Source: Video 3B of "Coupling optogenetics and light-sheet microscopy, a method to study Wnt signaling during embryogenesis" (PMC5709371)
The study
The authors fuse Drosophila β-catenin (Armadillo, Arm) to the blue-light-responsive plant protein CRY2 and to red fluorescent mCherry (Arm-CRY2-mCh), aiming to control Wnt signaling with light while filming living Drosophila embryos by light-sheet microscopy.

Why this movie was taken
It tests control in space along the anterior-posterior axis. The embryo is an arm XM19 mutant (its own Arm lacks the C terminus) overexpressing Arm-CRY2-mCh. Only the posterior region receives 488 nm blue light; the whole embryo is imaged in the red channel, so red shows where Arm-CRY2-mCh is. Single panel: the printed labels put "Light" on the left and "No light" on the right, so the posterior should be at the left. The exact border of the lit region is not marked. Images are probably projections of in-focus light-sheet planes. The printed clock runs from 00:00 to 16:37 hr, about 2.5 min per frame. No scale bar is visible; the developmental stage at the start is not stated.

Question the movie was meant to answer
How do the distribution of the red signal and the development of the embryo compare between the lit and unlit regions over time?

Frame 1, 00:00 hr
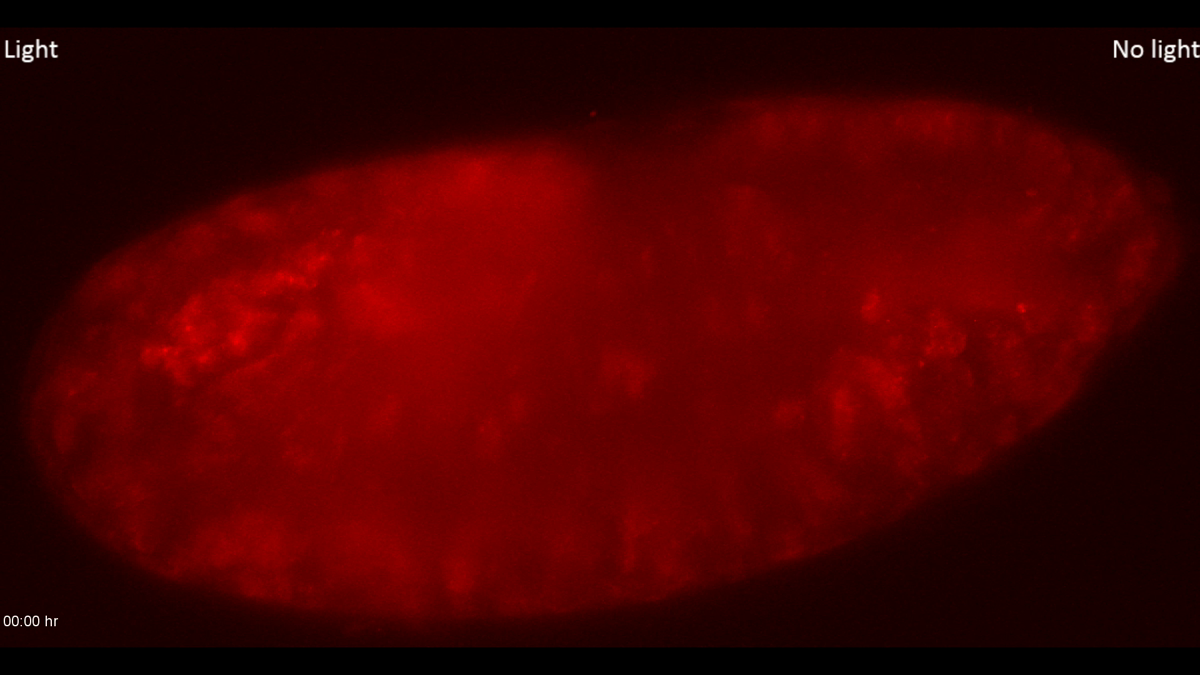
The system is a living Drosophila embryo in which one protein, Armadillo (β-catenin), does two jobs. At adherens junctions it links cadherin to α-catenin and so to actin. Free in the cytoplasm it is continually destroyed, unless Wingless/Wnt stabilises it to enter nuclei and activate TCF target genes that pattern each epidermal segment. XM19 Arm lacks the C terminus, so it largely supports adhesion but signals poorly; Arm-CRY2-mCh should supply the missing signaling. Blue light makes CRY2 oligomerise, and the authors intend such clusters to take Arm out of Wnt signaling. Lighting only the posterior therefore tests whether clustering and loss of patterning stay local.

The embryo is already past gastrulation: roughly repeated blocks along one flank suggest segments, and bright tissue along the posterior back ends in a sharp step near mid-length, probably the folded tip of an extended germ band. The exact stage is unclear. The fusion protein is mostly diffuse, and discrete puncta are about equally rare at both ends, so clustering has barely begun. A granular streak in the posterior is the strongest signal, yet the unlit anterior also holds bright patches, probably in the head. Folded, dense tissue or yolk autofluorescence could explain some of this, so the difference cannot yet be credited to light. Cell outlines and nuclei are not resolved.

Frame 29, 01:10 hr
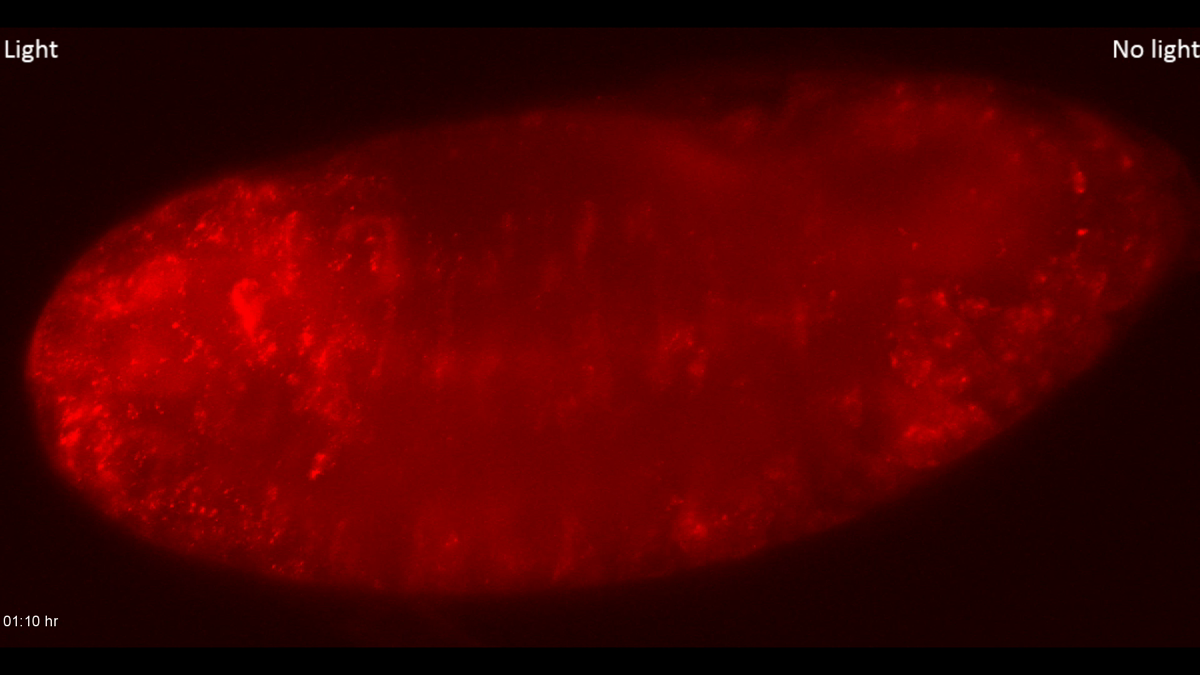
The embryo retracts its germ band: the abdomen, folded forward along the back, draws toward the posterior. The front of the bright dorsal tissue sweeps from about mid-length to about 28% of embryo length from the posterior pole, almost all in the first 30 minutes, then stays there to 01:10. It leaves a smooth, dim dorsal territory, probably amnioserosa over yolk, with repeated transverse bands below it that suggest segments. In other work the amnioserosa pulls on the germ band and is needed for retraction (PMC9574642), so tissues here stay coupled enough for most of the movement. Stopping well short of the pole fits the incomplete retraction the authors report for this embryo, although internal gut tissue could help set the position of this front.

Meanwhile, Arm-CRY2-mCh clusters mainly in the lit posterior. Fine puncta become about five times denser there by 00:07 and ten times by 00:30, while the unlit head gains about threefold and mid-trunk hardly changes. In the authors' whole-embryo test, puncta also appear within minutes of blue light and fade within about half an hour of its removal, so CRY2 oligomerisation is the likeliest cause. Tissue packing may exaggerate the difference, and head puncta, perhaps macrophages or scattered light, show that clustering is posterior-biased, not exclusive. Wnt output remains unmeasured.

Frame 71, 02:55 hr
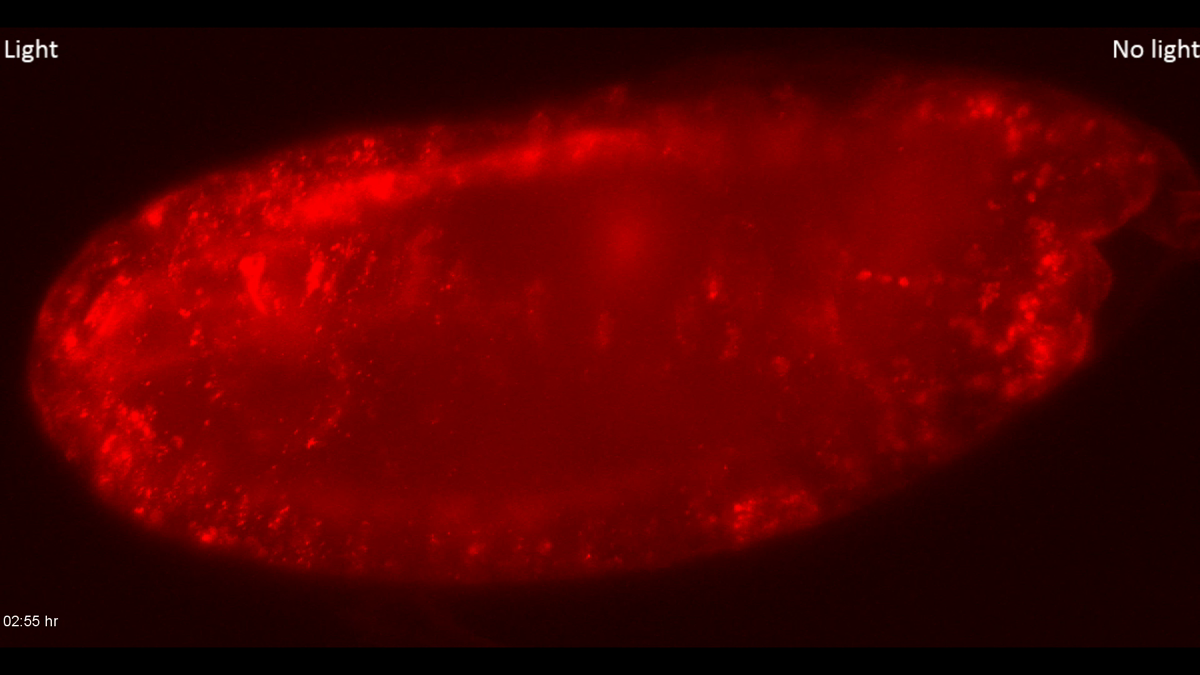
The embryo reshapes its back and head while germ-band retraction stays stalled: the edge of the posterior dorsal tissue remains at 28 to 30% of embryo length from the pole until about 02:40. A continuous Arm-CRY2-mCh-rich band forms along the dorsal side: it is confined to the posterior around 02:00, reaches mid-trunk by 02:20 and sharpens by 02:37, while the posterior dorsal step smooths out. This is probably early dorsal closure, in which epidermal flanks advance over a contracting amnioserosa. The band could be the epidermal margin or compacted amnioserosa, both junction-rich; some roll of the embryo could also bring it into view.

The head pulls away from its envelope. A notch opens by 01:45 and deepens between rounded lobes, suggesting that head involution is starting, although abnormal head shape in this mutant is possible.

Puncta in the lit posterior stay at about the density they had reached, while those in the unlit head nearly double, so the posterior excess shrinks from about 2.5-fold to about 1.5-fold. The authors' unlit embryo also gains puncta with age, mainly toward its ends, so this later rise in the head need not be light-driven. These movements show that tissues remain cohesive, not whether Wnt signaling has changed.

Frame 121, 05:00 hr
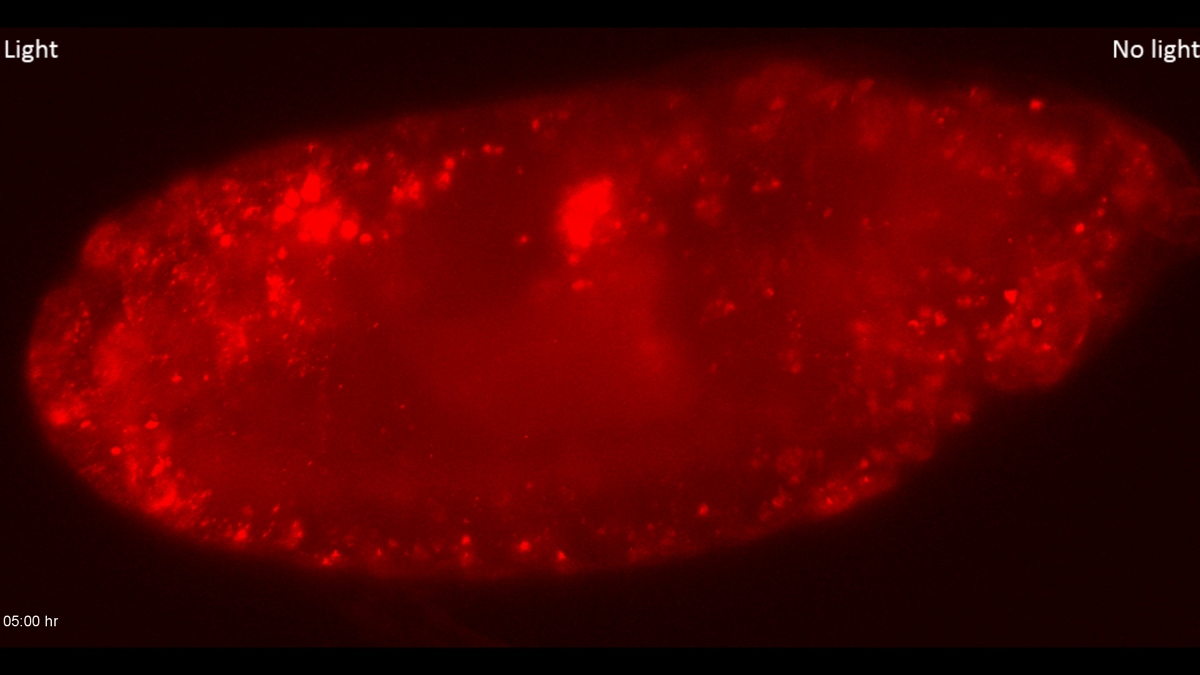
The embryo draws its dorsal tissue together into separate masses. The Arm-CRY2-mCh-rich dorsal band thins between 03:15 and 03:37 and is parted by 03:57. Its anterior piece then pulls together: it spans about 14% of embryo length at 02:55 but only about 6% by 05:00, as a compact mass, while the posterior piece becomes a cluster of rounded bodies. The piece's trailing edge moves only a few percent of embryo length per hour, so this is slow contraction, not the quick recoil of a sheet torn under tension. The band was therefore more likely amnioserosa than epidermal margin. In other work, amnioserosa remnants are internalised as the epidermis meets above them (PMC9574642), which would fit; failed adhesion, light damage or tissue leaving focus could contribute, and whether the epidermis closes over it is not visible.

In the head, the ventral lobe rounds into a separate bulge and remains outside, so involution is unfinished and may be stalling.

Fine puncta give way to coarser, rounder bodies at both ends, possibly dying cells or macrophages carrying debris. Puncta remain somewhat denser in the lit posterior than in the unlit head, but signal increasingly reflects cell fate and compaction. The head's lobed shape could be normal mid-involution form, so it says little about where light acts.

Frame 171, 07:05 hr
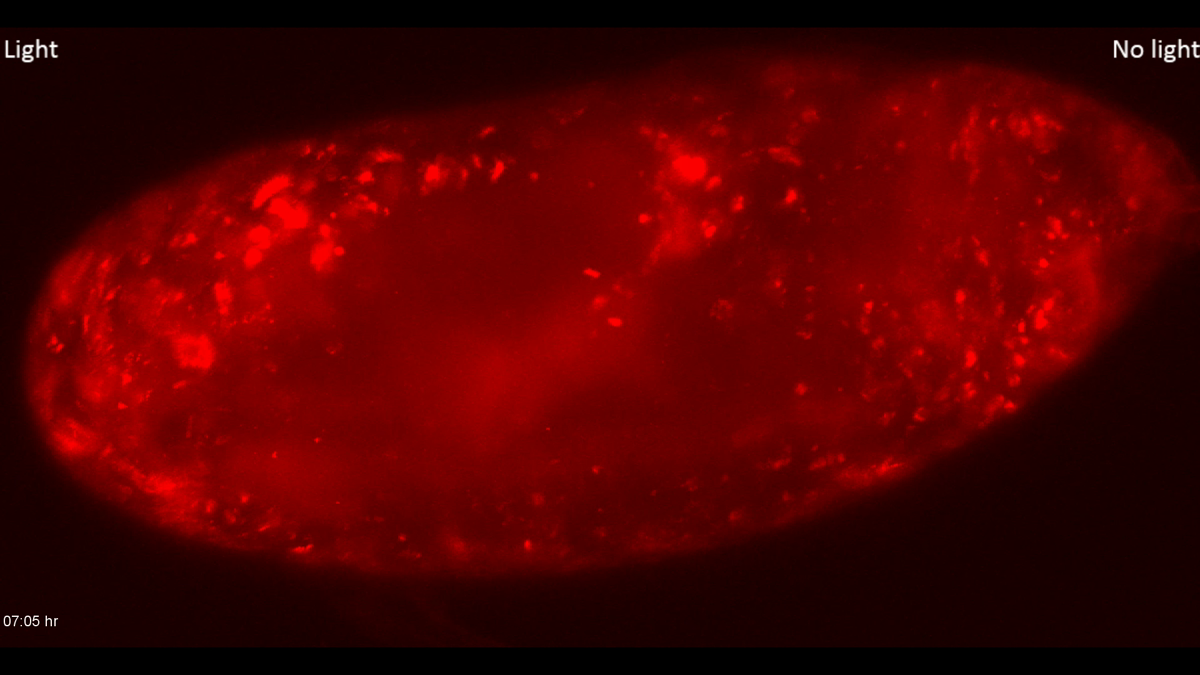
The embryo carries its contracted dorsal tissue forward, its head regains a smoother outline, and it begins to move. The compact Arm-CRY2-mCh-rich mass elongates by 05:42, then loosens, with smaller bodies around it, as it shifts forward by about 8% of embryo length by 07:05. If it is amnioserosa, cell death and uptake by macrophages would fit; this also happens after normal closure, so the earlier parting of the band need not mean failure.

The ventral head bulge flattens and its notch is nearly gone by 06:02, so my earlier reading of stalling involution now looks premature, though its internal shape is unresolved. The diffuse interior, probably yolk within the midgut, develops a saddle-shaped dorsal edge, then becomes narrower and oblique by 07:05, consistent with gut remodelling.

Tissues first lurch briefly around 06:37. From 06:52 the motion is sustained, with bodies streaked along the lit posterior at 06:55 and 06:57 and at both ends by 07:05. Early muscle twitching fits: in other work embryonic movement starts as disorganised twitches about 16 hours after laying (PMC11175612). Coarse bodies now occupy lit and unlit ends at similar density, so they are poor evidence of CRY2 clustering or local Wnt inhibition.

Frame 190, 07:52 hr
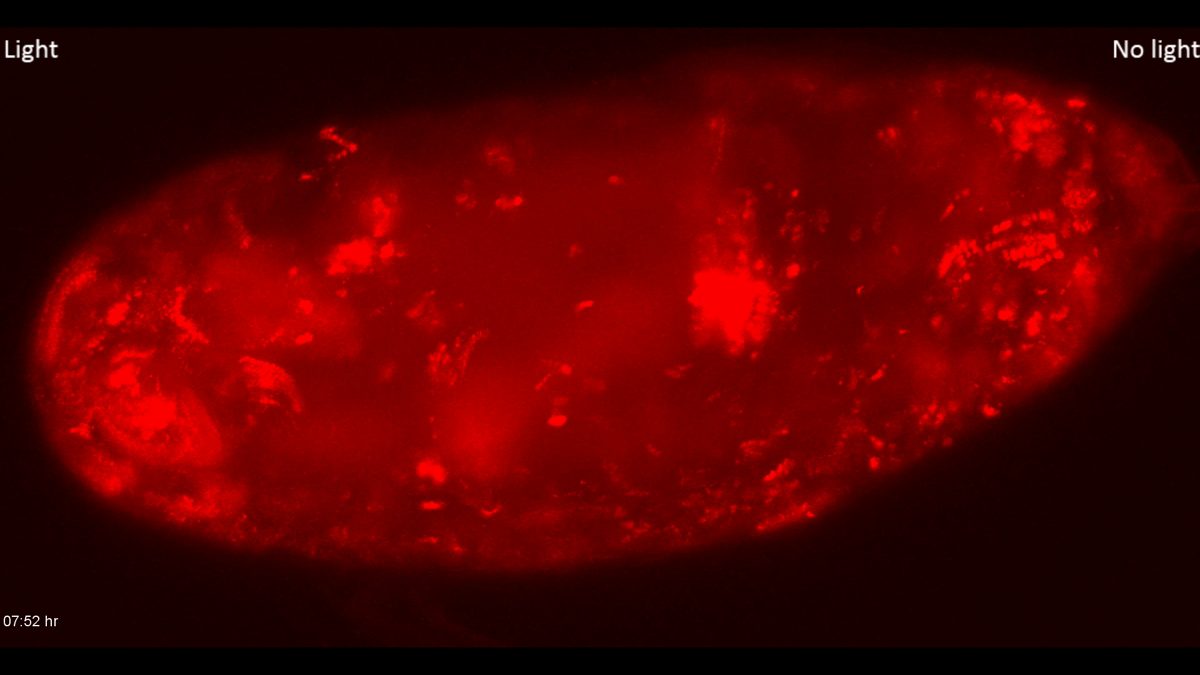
The embryo probably now has working muscle that keeps its tissues in motion, continuing the twitching that began before 07:05. Tissue positions already change from frame to frame through 07:30, and bodies are displaced and distorted more strongly from 07:37. By 07:45 the posterior dorsal cluster appears as a scalloped chain, and by 07:52 head puncta form comb-like repeated rows, as expected if the same bodies shift between successive image planes. In other work, the first embryonic movements arise in muscle itself, about two hours before rhythmic nerve-driven bouts (PMC11175612). Both lit and unlit ends move, although contraction in one region could drag the other.

The mid-dorsal Arm-CRY2-mCh-rich mass rounds up by 07:45 and lies deeper or more ventral at 07:52, still bright and compact. The posterior chain leaves the dorsal edge as an oval, folded structure appears near the posterior pole, probably hindgut. Gut movement or the body rolling inside its unchanged envelope could explain both. Motion-smeared shapes cannot be read as CRY2 clusters.

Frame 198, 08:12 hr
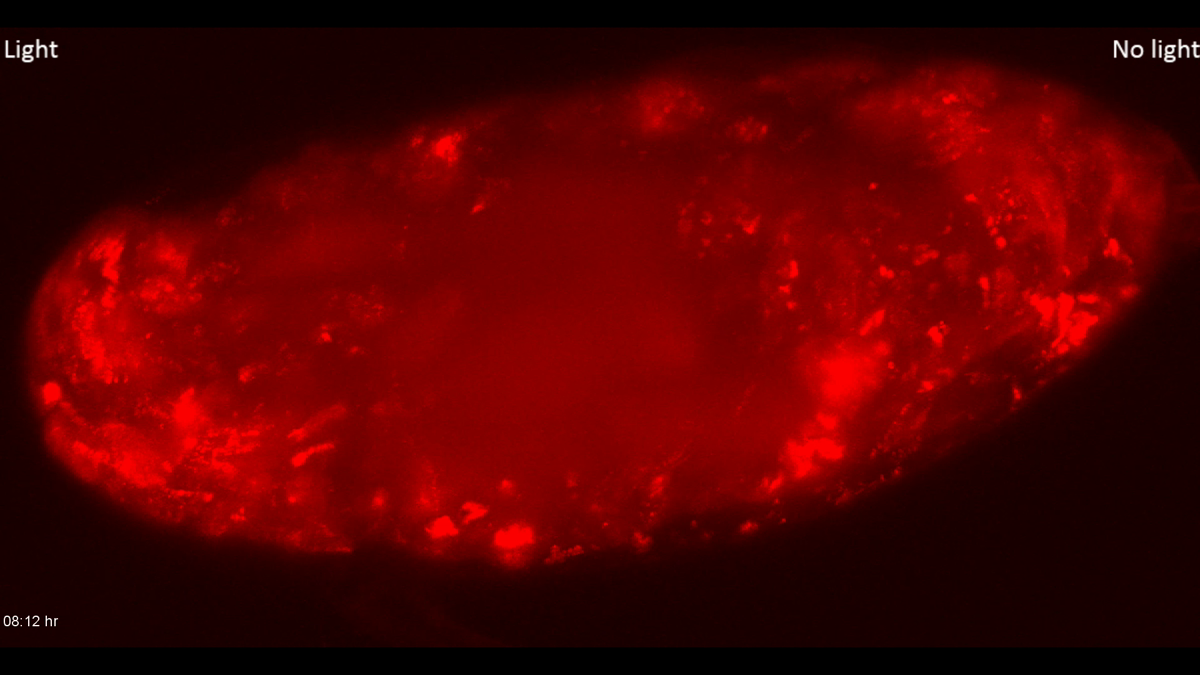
The embryo now moves as a muscular body, with tissues shifting back and forth between frames and then lurching together. The Arm-CRY2-mCh-rich mass rises dorsally at 07:55, sinks by 08:00 and stretches into a transverse band between 08:02 and 08:10. Its ventral shift at 07:52 was therefore reversible movement, not lasting internalisation.

From 08:02 a second transverse row of bodies appears in the posterior trunk, so the two rows bracket the diffuse, probably yolk-filled midgut. They could be debris or macrophages collected in grooves between gut lobes. In other work, the central midgut constriction needs Wingless/Arm signaling, but no constriction is resolved here.

The largest step comes between 08:10 and 08:12: bright bodies end up along the ventral side in both trunk regions, and the posterior back pulls inward. A roll plus body-wall contraction fits best. Muscle evidently works, but with lit and unlit ends moving together, the movement gives no sign of local Wnt inhibition.

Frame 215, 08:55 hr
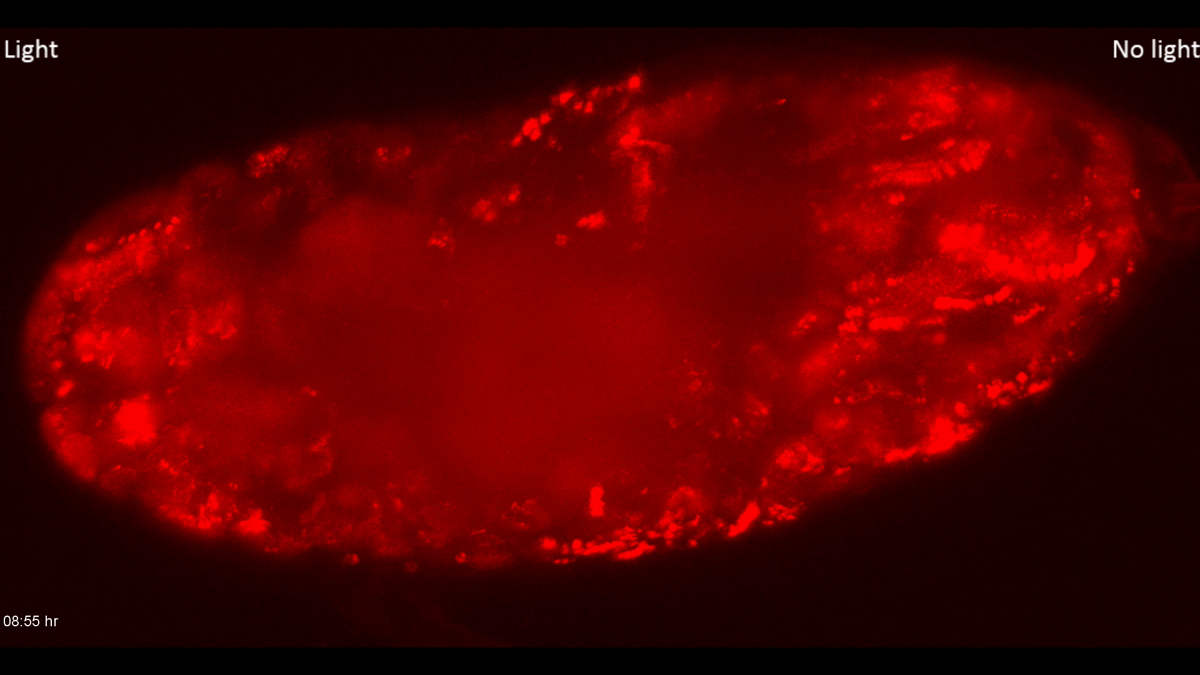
The embryo keeps moving in bouts, and its muscles are probably driving them. Head bodies look compact at 08:40, smear by 08:47 and form long comb-like rows by 08:55, as expected if tissue slides while successive image planes are collected. The posterior back, drawn inward at 08:12, is rounded again by 08:55, so that indentation was a reversible contraction or roll rather than a lasting defect.

The compact Arm-CRY2-mCh-rich mass in the anterior trunk looks broader at 08:20, then fades after 08:35 and is not recognisable by 08:55. It may have broken up or left focus. From 08:27, rounded bodies repeatedly line the ventral side. Macrophages carrying debris are possible, since in other work they spread along the nerve cord, but rolling could also bring them there.

The yolk-like interior bulges toward the posterior back from about 08:40, perhaps as a gut lobe, without a resolved constriction. The unlit head now carries at least as much bright material as the lit posterior, giving no sign of light-restricted clustering.

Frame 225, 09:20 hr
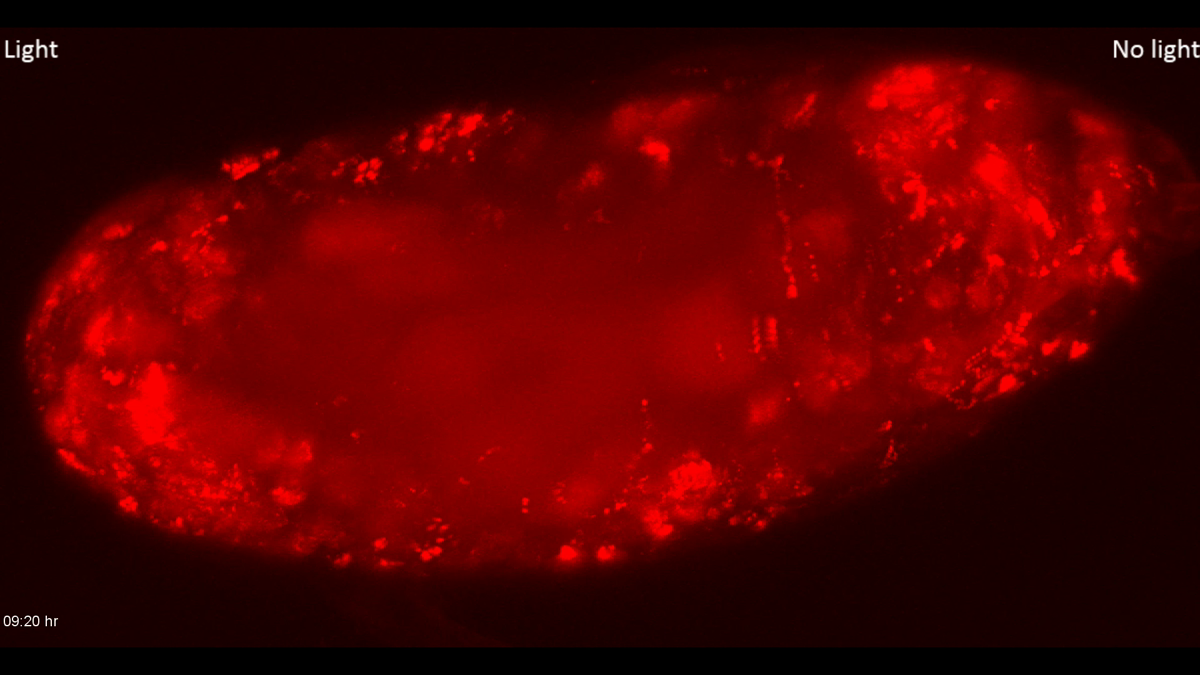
The embryo keeps contracting and rolling inside its envelope, with no lasting change of form. In the unlit head, bodies drawn into rows along the body axis at 08:55 are smeared mostly across it at 09:00, and look compact by 09:02 to 09:07. By 09:20, fine transverse rows of beads appear at the head–trunk boundary. Each row is probably one body caught at successive image planes, so tissue is being displaced in more than one direction, as expected of body-wall muscle. At one frame per 2.5 minutes, isolated twitches cannot be told from coordinated peristalsis.

The posterior back is drawn inward between about 09:02 and 09:12, then rounds out by 09:20, supporting the reversible contraction or roll inferred earlier. Ventral bodies form a dense line at 09:12 but disperse by 09:20, while clusters reappear dorsally; rolling explains this better than macrophage migration.

The yolk-like interior looks patchier, possibly gut lobes, without a clear constriction. Arm-CRY2-mCh-rich bodies persist at both ends, giving no evidence of light-restricted clustering.

